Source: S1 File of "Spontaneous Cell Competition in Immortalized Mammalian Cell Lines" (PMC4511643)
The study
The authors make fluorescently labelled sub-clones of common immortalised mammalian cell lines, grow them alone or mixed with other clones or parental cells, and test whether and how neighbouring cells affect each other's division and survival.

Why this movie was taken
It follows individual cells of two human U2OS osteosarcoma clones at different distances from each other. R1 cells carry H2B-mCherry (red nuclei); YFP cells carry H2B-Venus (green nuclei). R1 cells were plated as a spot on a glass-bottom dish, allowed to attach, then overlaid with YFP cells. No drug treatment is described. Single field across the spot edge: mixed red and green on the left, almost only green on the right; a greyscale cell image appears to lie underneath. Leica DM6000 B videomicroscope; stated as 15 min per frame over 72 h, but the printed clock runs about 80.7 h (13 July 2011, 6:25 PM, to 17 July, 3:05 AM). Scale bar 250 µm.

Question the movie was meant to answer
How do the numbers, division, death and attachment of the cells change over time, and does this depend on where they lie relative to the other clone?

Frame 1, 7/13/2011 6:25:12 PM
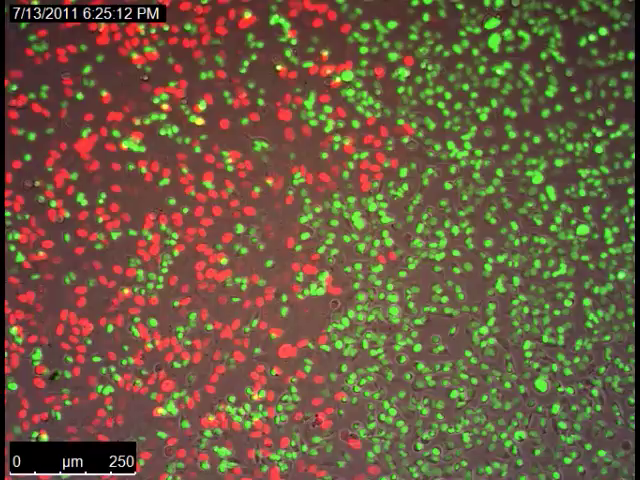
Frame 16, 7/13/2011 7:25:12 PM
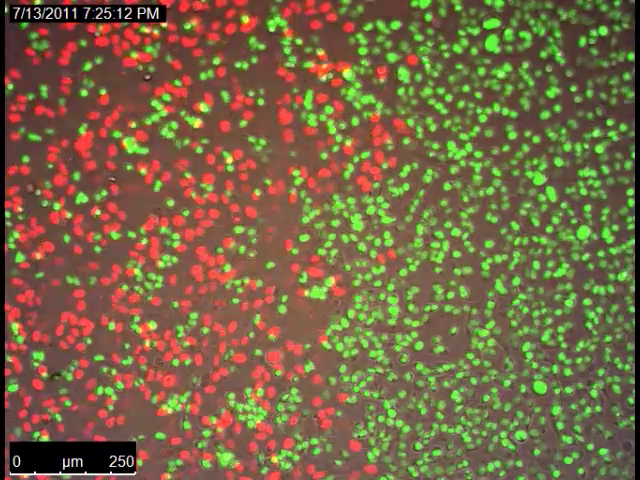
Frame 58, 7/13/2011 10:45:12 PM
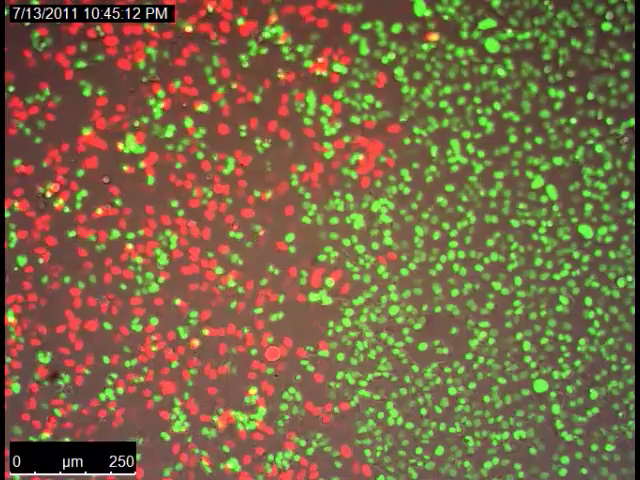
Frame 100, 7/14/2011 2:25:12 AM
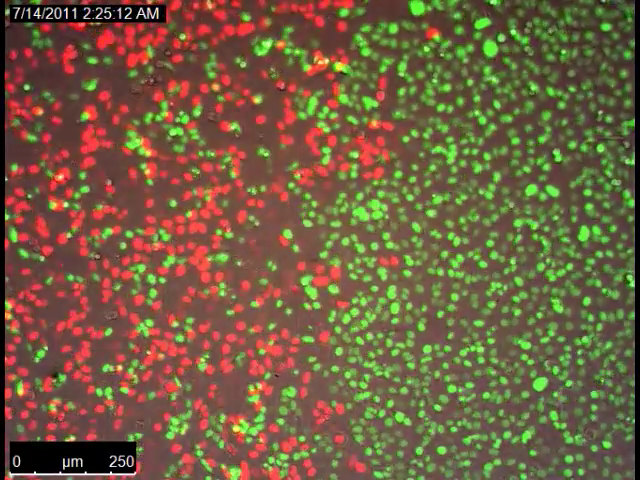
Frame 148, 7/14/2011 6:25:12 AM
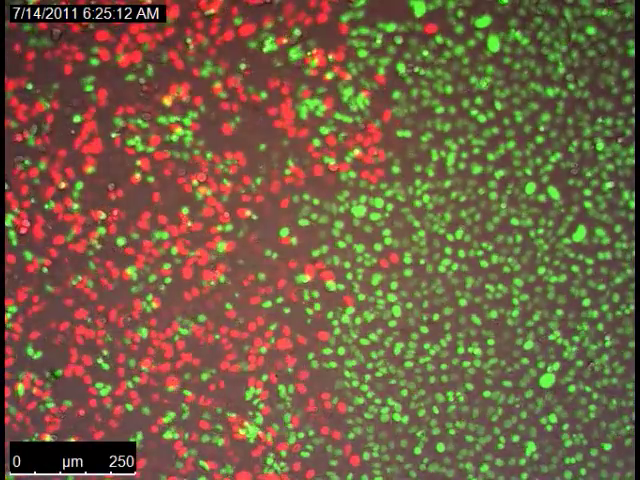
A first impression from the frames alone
YFP loss increases with distance from the YFP carpet. Detected YFP nuclei in the spot fell from about 208 to 98. The loss was about 80% in the third farthest from the carpet, 60% in the middle third and 20% near the edge, while the carpet stayed dense. R1 neighbours killing or evicting YFP cells would give this gradient. So would survival support from nearby YFP cells, resupply from the carpet, or poorer attachment of the deep cells. The unusual part is that sister lines of one tumour line have fates that depend on neighbourhood. Cause is inference.

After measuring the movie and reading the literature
Weaker cells vanish deepest inside the rival patch
In one film of two sister human tumour cell clones, about 86% of the slower-growing cells more than 300 micrometres inside the rival's patch were gone after three days, against about 40% at 100 to 300 micrometres and few at the edge; the cause of the difference is untested.

First, what could not be tested: this is one field of one film, without a sparse YFP culture lacking R1 cells, and I counted nuclei rather than following each cell to division, death or detachment. The loss pattern is seen; its cause is inferred.

The observation holds. YFP counts in the spot went 60->7 in the far third, 91->32 in the middle and 79->60 near the sheet, while R1 counts were flat or rose. Measured from the sheet edge, 14 of about 101 YFP cells remained beyond 300 µm, 43 of 70 at 100-300 µm and 51 of 56 within 100 µm. Deep loss survives three thresholds, five ways of drawing the edge and a strip bootstrap. It is not a smooth slope: the two deepest bins lost equally, and the 100-200 µm bin disagrees between parts of the field. Edge dimming distorts mid-film counts, but not enough at the end.

The pattern forms late. Each third lost about a quarter of its YFP cells in the first 150 frames, and at frame 450 the zones beyond and within 300 µm still looked alike.

The rim must be read with care. The sheet advanced about 48 µm into the spot, and immigration alone could account for all YFP cells in the outer 100 µm. It could bring only about three to 100-200 µm and none beyond, where broken tracks remain the weak point.

For the rest, the paper's own account serves best. R1 cells trigger YFP apoptosis, and cells inside the spot die more than those touching R1 at the border, which the authors ascribe to contact dose. In this film the evidence on dose is mixed. Starting R1 neighbourhood does not follow later loss and distance remains the stronger predictor over the whole film. But local R1 density has a small negative effect when windows are pooled, and deep survivors became more R1-surrounded as time went on, as dose would predict, or as loss itself would produce.

Competition models in MDCK cells already say that losers sorted from winners outlast mixed ones, and in pluripotent cells loser death can extend past a border through crowding. What remains new is a depth profile in a zone that the paper pools, with part of it left unscored. A protective reach of the YFP sheet over 100-300 µm is possible but unlikely on this evidence. Interest is modest: the main result is published and the added detail rests on one field.

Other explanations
1. Carpet cells moving in create the whole pattern. For: the edge advances about 48 µm and edge cells drift leftward. With measured steps plus that shift, 42-53 carpet founders would sit in the first 100 µm, enough to explain all of the about 51 YFP cells there, so rim persistence is not evidence of survival. Against: only 2-3.4 reach 100-200 µm and none further, where 23 + 20 remain. Division of arrivals and fast cells missed by broken tracks are not covered. Sole cause 0.1; main cause within 100 µm likely.
2. Support from the YFP sheet reaching 100-300 µm. For: distance effect beyond local density. Against: Fig 2D death is flat beyond one cell layer on the carpet side; three of four single windows show no significant distance effect; deep cells do become more R1-surrounded. About 0.12.
3. Poor attachment of YFP seeded onto the spot. For: uniform 25% early loss. Against: the difference arises later, and the paper says death mostly precedes detachment. About 0.08.
4. Dimming, focus or overlap. Real mid-film, too small at the end. About 0.05.

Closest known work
PMC4511643 (source, opened) is nearest: same film, YFP eliminated inside the spot, Inner worse than border. Left as new: the depth profile within the spot, its late onset, and the poor fit to starting R1 neighbours.
PMC8137148 (passages opened): model of MDCK competition; contact-type killing depends on heterotypic perimeter, and sorted losers outlast mixed ones. Same logic; that part is simulation.
PMC8443275 (passages opened): human pluripotent cells; loser death reaches beyond the border through crowding. Similar reach, different geometry (losers in their own sheet) and a mechanical cause.
PMC4914932 (title and opening only): YAP-active MDCK cells extruded depending on neighbours.

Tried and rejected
A first detector counted gaps between red nuclei as green and was dropped. Replayed footage: none found. Founder-track survival by zone or R1 fraction: no clear trend, but lost tracks are often missed detections, so no weight is given. Resupply as sole cause rejected beyond 100 µm only, using Gaussian and measured steps. Scoring of single deaths was not achieved.

